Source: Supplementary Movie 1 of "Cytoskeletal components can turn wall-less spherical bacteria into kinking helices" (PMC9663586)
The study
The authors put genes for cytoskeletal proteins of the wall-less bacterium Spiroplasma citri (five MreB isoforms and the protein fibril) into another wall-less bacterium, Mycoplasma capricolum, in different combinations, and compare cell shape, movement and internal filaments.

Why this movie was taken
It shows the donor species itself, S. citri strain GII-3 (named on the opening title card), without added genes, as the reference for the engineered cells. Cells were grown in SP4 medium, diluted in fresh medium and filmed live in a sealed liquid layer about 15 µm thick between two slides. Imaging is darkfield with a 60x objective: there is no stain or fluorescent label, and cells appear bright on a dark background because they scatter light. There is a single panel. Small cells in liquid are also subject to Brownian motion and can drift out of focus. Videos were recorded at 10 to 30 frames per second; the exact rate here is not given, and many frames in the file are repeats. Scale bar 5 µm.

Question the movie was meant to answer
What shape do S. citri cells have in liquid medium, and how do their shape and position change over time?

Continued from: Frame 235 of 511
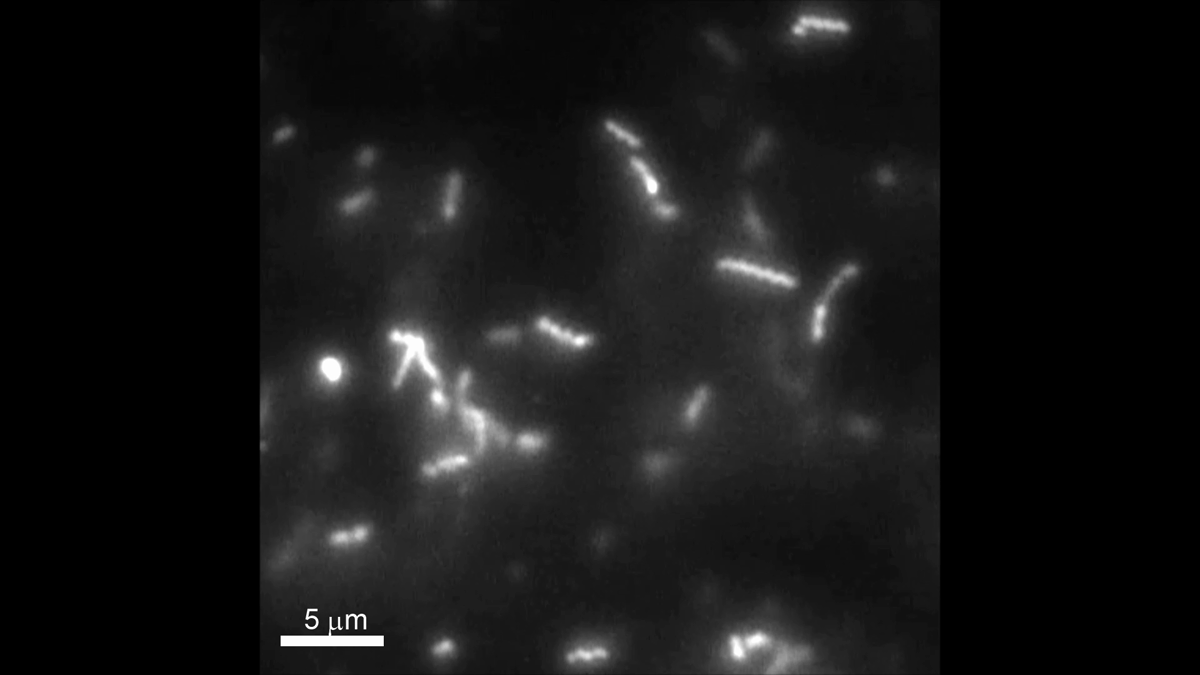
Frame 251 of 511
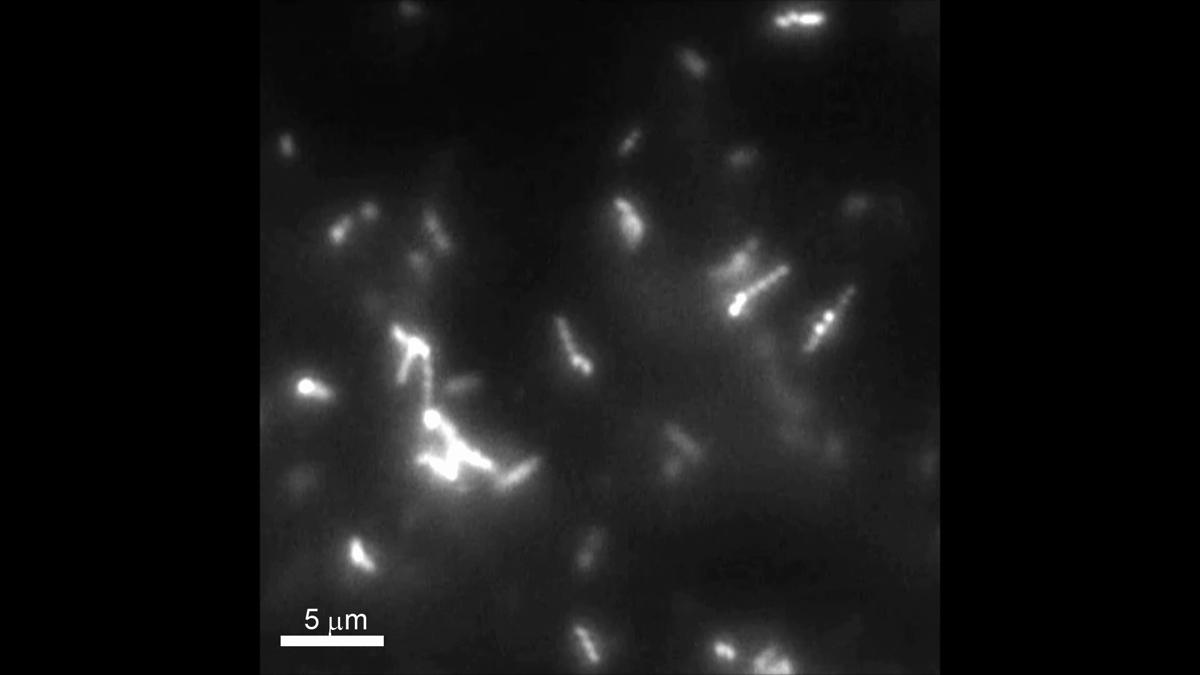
The S. citri helices keep switching between bent and straight, and bends recur at the same places, as expected if the MreB–fibril ribbon has preferred switching sites. The rightmost helix is the best case: it shows a foot at its lower end, nearly straightens, repeats the foot, then straightens into a beaded rod. Its neighbour bows with one end upturned before straightening, so I was probably wrong to suggest it was behaving passively. The central helix folds into an L at mid-body and ends with only a short foot, but its curve briefly reverses between, so no kink can be traced.

In the clump, the form I called one long helix also re-forms a near-right-angle corner about 2 µm from its upper end, opens it, then sharpens it again. A short third arm meets that corner, however, so it may be a junction between cells rather than a kink. Its lower end meets its neighbours again, making a continuous chain with a bright junction, probably overlapping segments; reversible adhesion or chance contact would both fit. The compact body nearby lengthens into a tailed form, probably tipping from end-on. Cells turn and shift about 1–2 µm, partly with the shared drift.

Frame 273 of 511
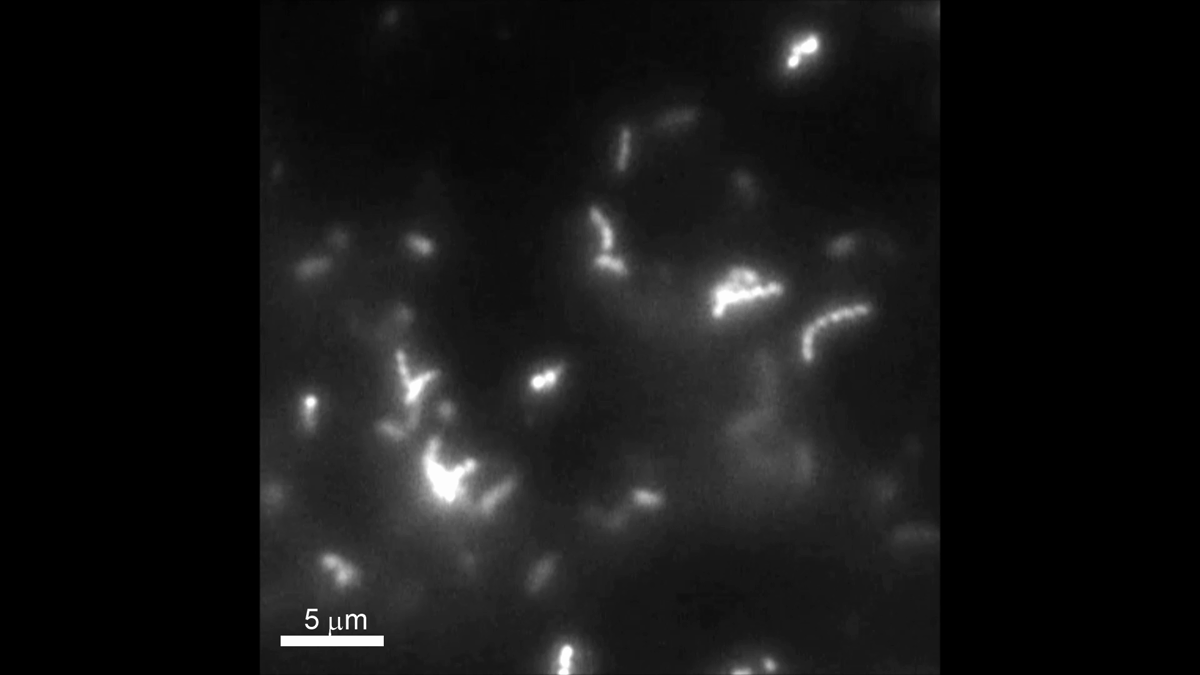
The S. citri cells fold and unfold different parts of their helices, and the central cell gives a clean case of a fold closing. It first straightens to about 3 µm, bends abruptly into an L near mid-body, and its two arms then draw together until it is a compact, two-lobed form about half as long. Local switching of the MreB–fibril ribbon could make such a hinge, though the final shortening may be partly tilt. The rightmost helix bends near its lower end, then nearer the upper end, nearly straightens and finally curves strongly in its lower third, so again no kink runs steadily along it.

In the clump, the corner opens into a Y and the chain parts from its lower neighbours, so their contact was reversible. A third arm still meets the corner, which favours a junction between cells over a kink within one. The rightmost helix's neighbour, straight and evenly beaded at first, ends touching or overlapping the folding cell beside it. Sustained swimming is still not evident.

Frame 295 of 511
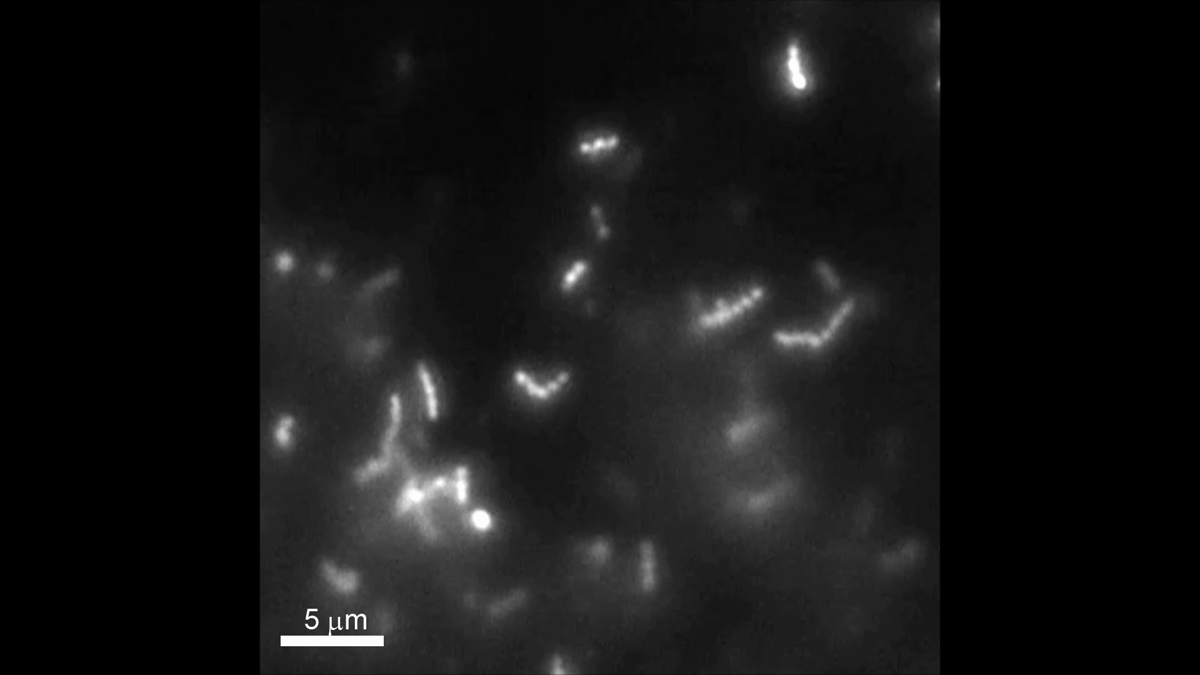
The S. citri cells hold and move their folds, but the rightmost helix does not give a clean travelling kink. Its foot flips from one side to the other, a corner forms in the lower third and it nearly straightens; the next bend lies below mid-body, then in the upper third, then back near mid-body. Handedness switching at several sites along the MreB–fibril ribbon could do this, and rolling could add to it, while the cell shifts less than about 1 µm.

The central cell's closure reverses: one arm keeps its direction while the other shortens to a bright spot, then swings out into a shallow beaded V. The hinge probably persisted while that arm pointed end-on.

In the clump, the cornered chain parts at its bend, freeing a straight rod of about 2.5 µm, so that corner was a junction between two cells, not a kink in one long helix; contact is the simplest cause, though a final step of division cannot be excluded. A short beaded cell above turns roughly 80° without bending, as Brownian rotation could do.

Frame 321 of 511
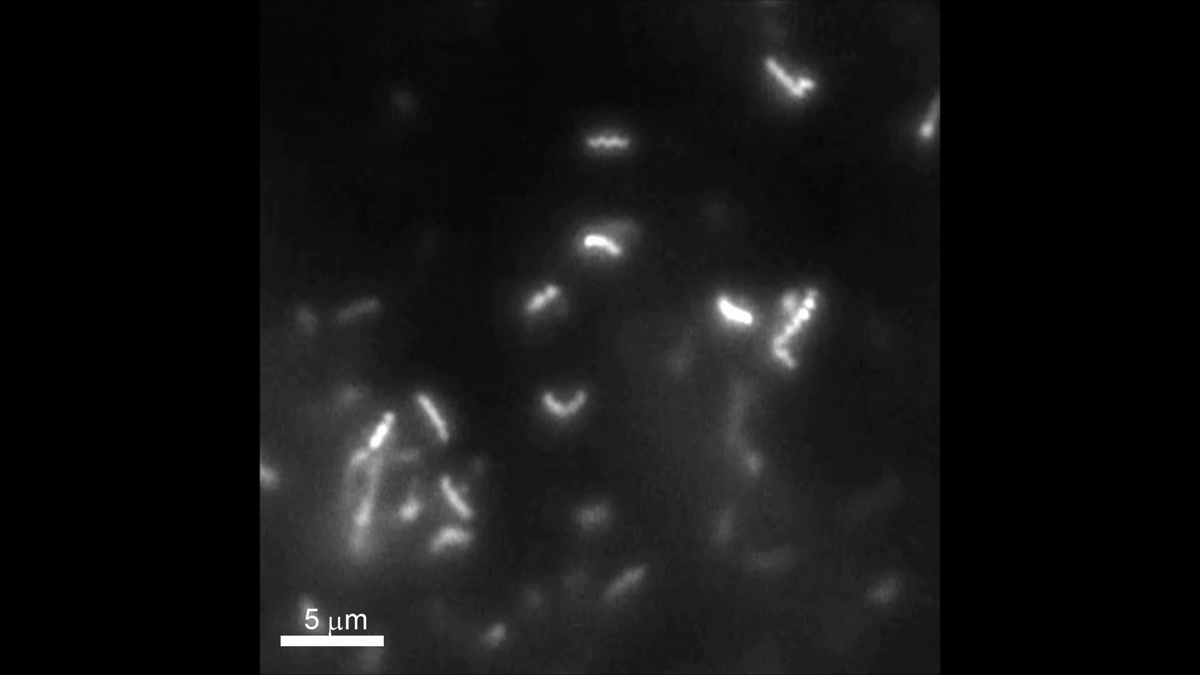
The S. citri cells undergo real changes of body shape, shown best by the central helix. Its V closes into a compact form, reopens as an inverted arch, straightens into a beaded rod of about 3.5 µm, then quickly bends into a U at mid-body. The rod is longer than the roughly 2 µm span of the U, so rolling alone cannot explain this last change; reversible switching in the MreB–fibril ribbon probably can, although thermal bending at a soft hinge remains possible.

The rightmost helix loses its mid-body bend and straightens, then bends near its lower end, nearly straightens and re-forms a foot there, so its lower end is again where bends recur.

The clump loosens into mostly separate rods, so much of its cohesion was reversible contact. Its round bright body lengthens into a beaded rod, probably a cell that had been end-on, and the rod freed earlier kinks and straightens without touching neighbours. Directed swimming is still not evident.

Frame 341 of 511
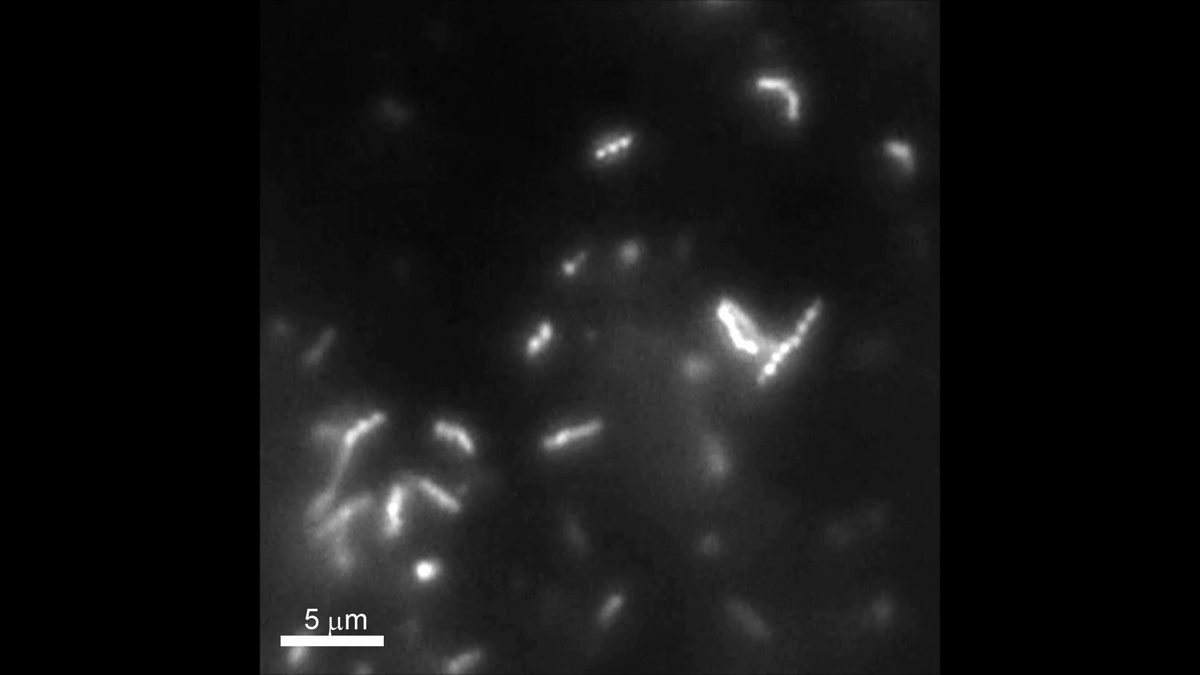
The S. citri cells keep switching between bent and straight, and the central helix gives another kink candidate. Its U deepens, then opens while the bend moves from mid-body toward one end; after one partial step back inward, the cell straightens at about 3 µm. Handedness switching along the MreB–fibril ribbon that leaves at an end would look like this, though rolling could mimic part of it.

The rightmost helix, by contrast, flexes and straightens twice without a traceable kink, ending as an evenly beaded rod about 4 µm long. The compact cell beside it lengthens, curves and ends as two parallel strands, either one helix folded into a hairpin or two cells side by side.

A rod above the clump, straight at first, abruptly bends and holds that bend, while a short zigzag helix, its turns directly visible, stays straight and only tilts. Most cells still shift only 1–2 µm, so directed swimming remains unshown.

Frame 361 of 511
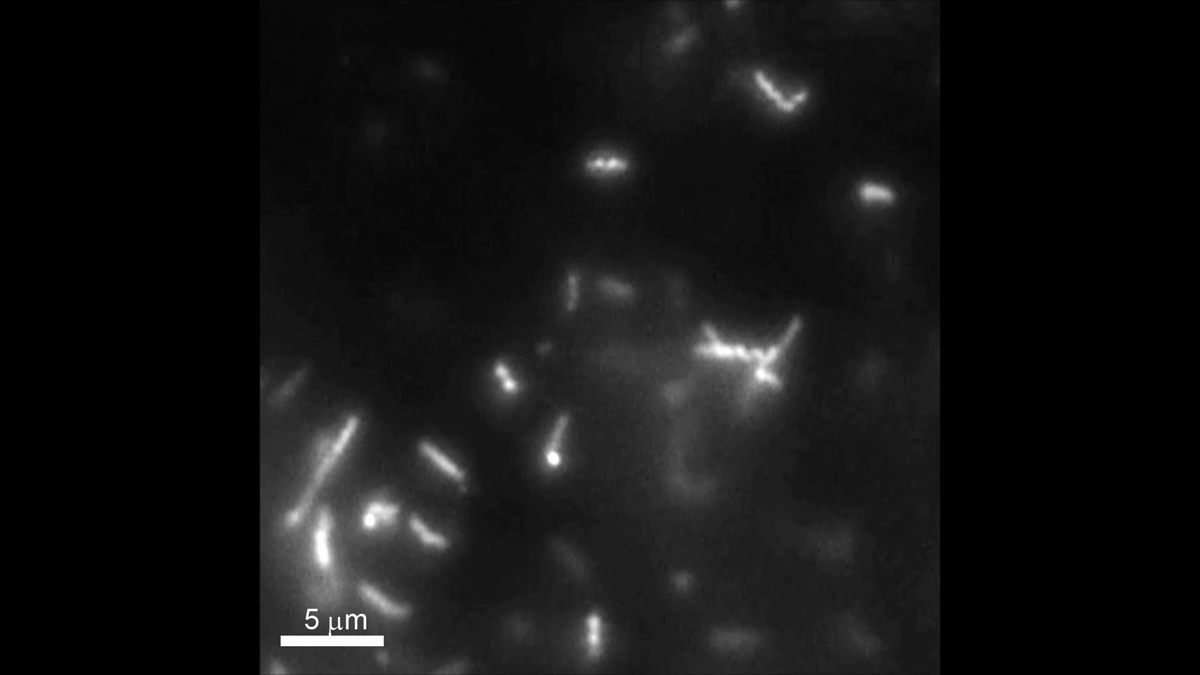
The S. citri cells keep reversing their bends, and a lone helix beyond the short zigzag cell shows this best. A sharp corner near one end disappears as the cell straightens to a beaded rod. The same end then turns up the opposite way, the cell straightens again, and a new bend in that direction forms farther in, about 1 µm from the tip. Handedness switching that repeatedly begins at this end of the MreB–fibril ribbon would fit, but rolling could mimic the reversal, and no kink crosses the body.

The central helix bends near one end, then nearer mid-body, and folds into an L; one arm shrinks to a bright spot, probably pointing end-on. In the clump, a kinked form about 6 µm long straightens, as one long cell or two aligned cells would.

The parallel strands splay and now cross, so two cells are likelier than a hairpin. The zigzag helix mostly tilts. Nearly all cells that can be followed move the same way, by about 1.6 µm on average, so flow rather than Brownian motion alone carries them.

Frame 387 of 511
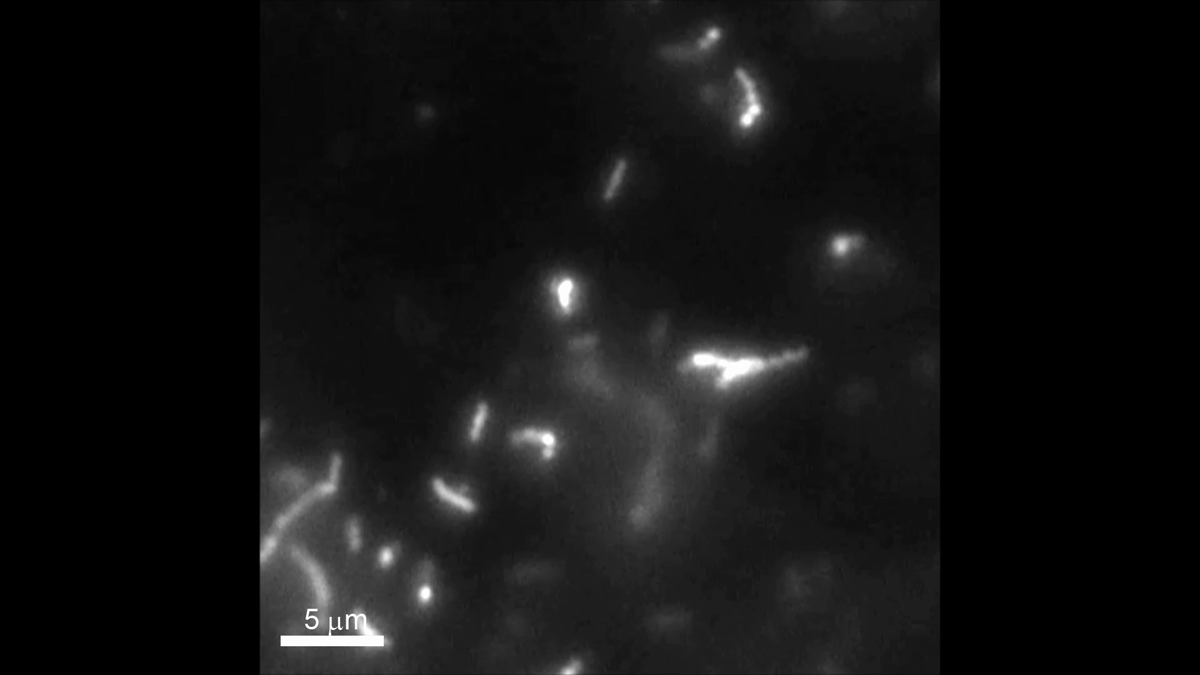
The S. citri cells keep refolding their helices, and the central cell gives the clearest case. The arm that had shrunk to a bright spot swings out beside its neighbour arm, making an L and supporting the end-on reading. The cell nearly straightens, folds abruptly into a compact form, and ends with a right-angled foot. A persistent or repeatedly switching hinge in the MreB–fibril ribbon would fit, although tilt contributes to the changes in length.

The end of the long clump helix turns up, straightens, turns sideways and turns up again, always within about 1–1.5 µm of the tip. The lone helix likewise straightens and re-bends near one end. Such repeated bends suggest preferred switching sites, but no kink crosses either cell.

The crossed cells swing into alignment and briefly show as two offset beaded strands, strengthening the two-cell reading. The zigzag cell turns without bending. Several cells shift 1–3 µm in the same shared direction as before, so flow still contributes; directed swimming remains unshown.

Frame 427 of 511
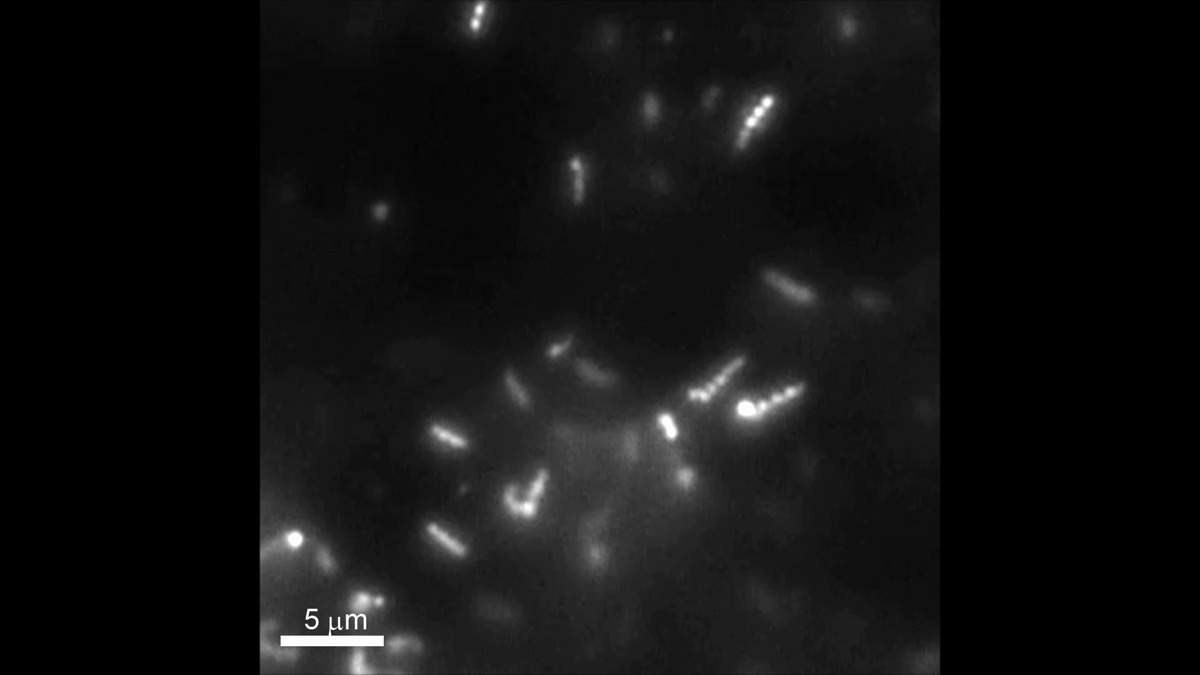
The crossed S. citri cells separate into two helices, which settles the hairpin question, and each then flexes by itself. One turns up an end while its partner becomes a straight beaded rod nearly 4 µm long; later they touch, part again and bend differently. Shared flow would tend to move close neighbours alike, so local switching in each MreB–fibril ribbon is a better explanation, though thermal flexing remains possible.

The central helix's foot gives way to a mid-body bend and a tight V; it then opens into a curved rod and refolds several times before finishing as an unequal U. These repeated folds near mid-body look like one hinge opening and closing rather than a kink passing along. The long clump helix straightens, then its end folds the opposite way, opens again and becomes a bright spot, probably as it tips.

The lone helix loses its foot and ends straight, its turns about 0.6–0.7 µm apart, close to the roughly 0.71 µm pitch measured in S. eriocheiris (PMC9582952). The short zigzag cell shows a shallow bend, so even short cells can flex. Many cells, bending or rigid, drift 1–3 µm in the shared direction, which strengthens the case for flow rather than swimming.

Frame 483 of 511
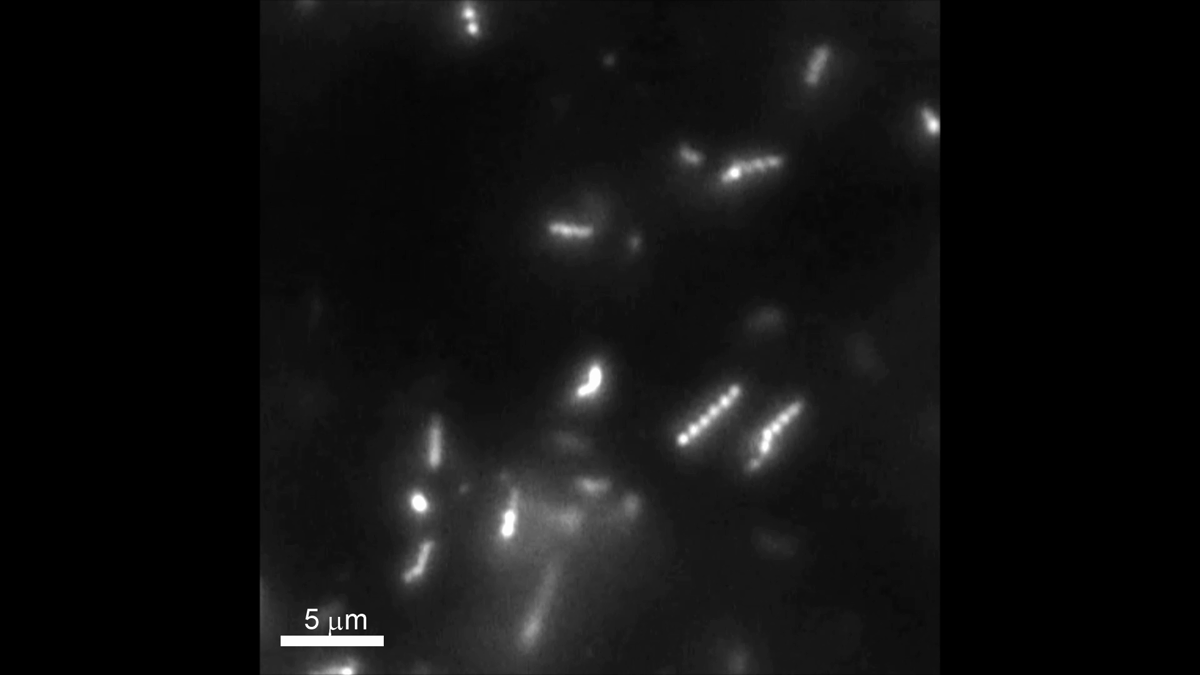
The paired S. citri helices now put more than one bend in a single body. The outer cell's bright end opens into a Z with two corners, then a hooked form, and then a single corner near its lower end; the arm below it lengthens, shortens and nearly straightens. Two simultaneous bends would bound a middle segment of opposite handedness, as in published kink pairs, so this is the most kink-like shape so far. The corners cannot be followed continuously, though, and rolling may contribute. Its partner straightens, turns up its other end, arches, and straightens again to about 3.6 µm with its turns evenly spaced, so the coil survives each deformation.

The lone helix folds sharply and then straightens, while the central cell keeps re-forming an L around a lasting hinge. Even a short cell, about 2 µm long, arches, whereas the zigzag cell only rotates about 90°. Flexing and rigid cells alike shift about 1–2.5 µm in a shared direction, favouring flow over swimming.

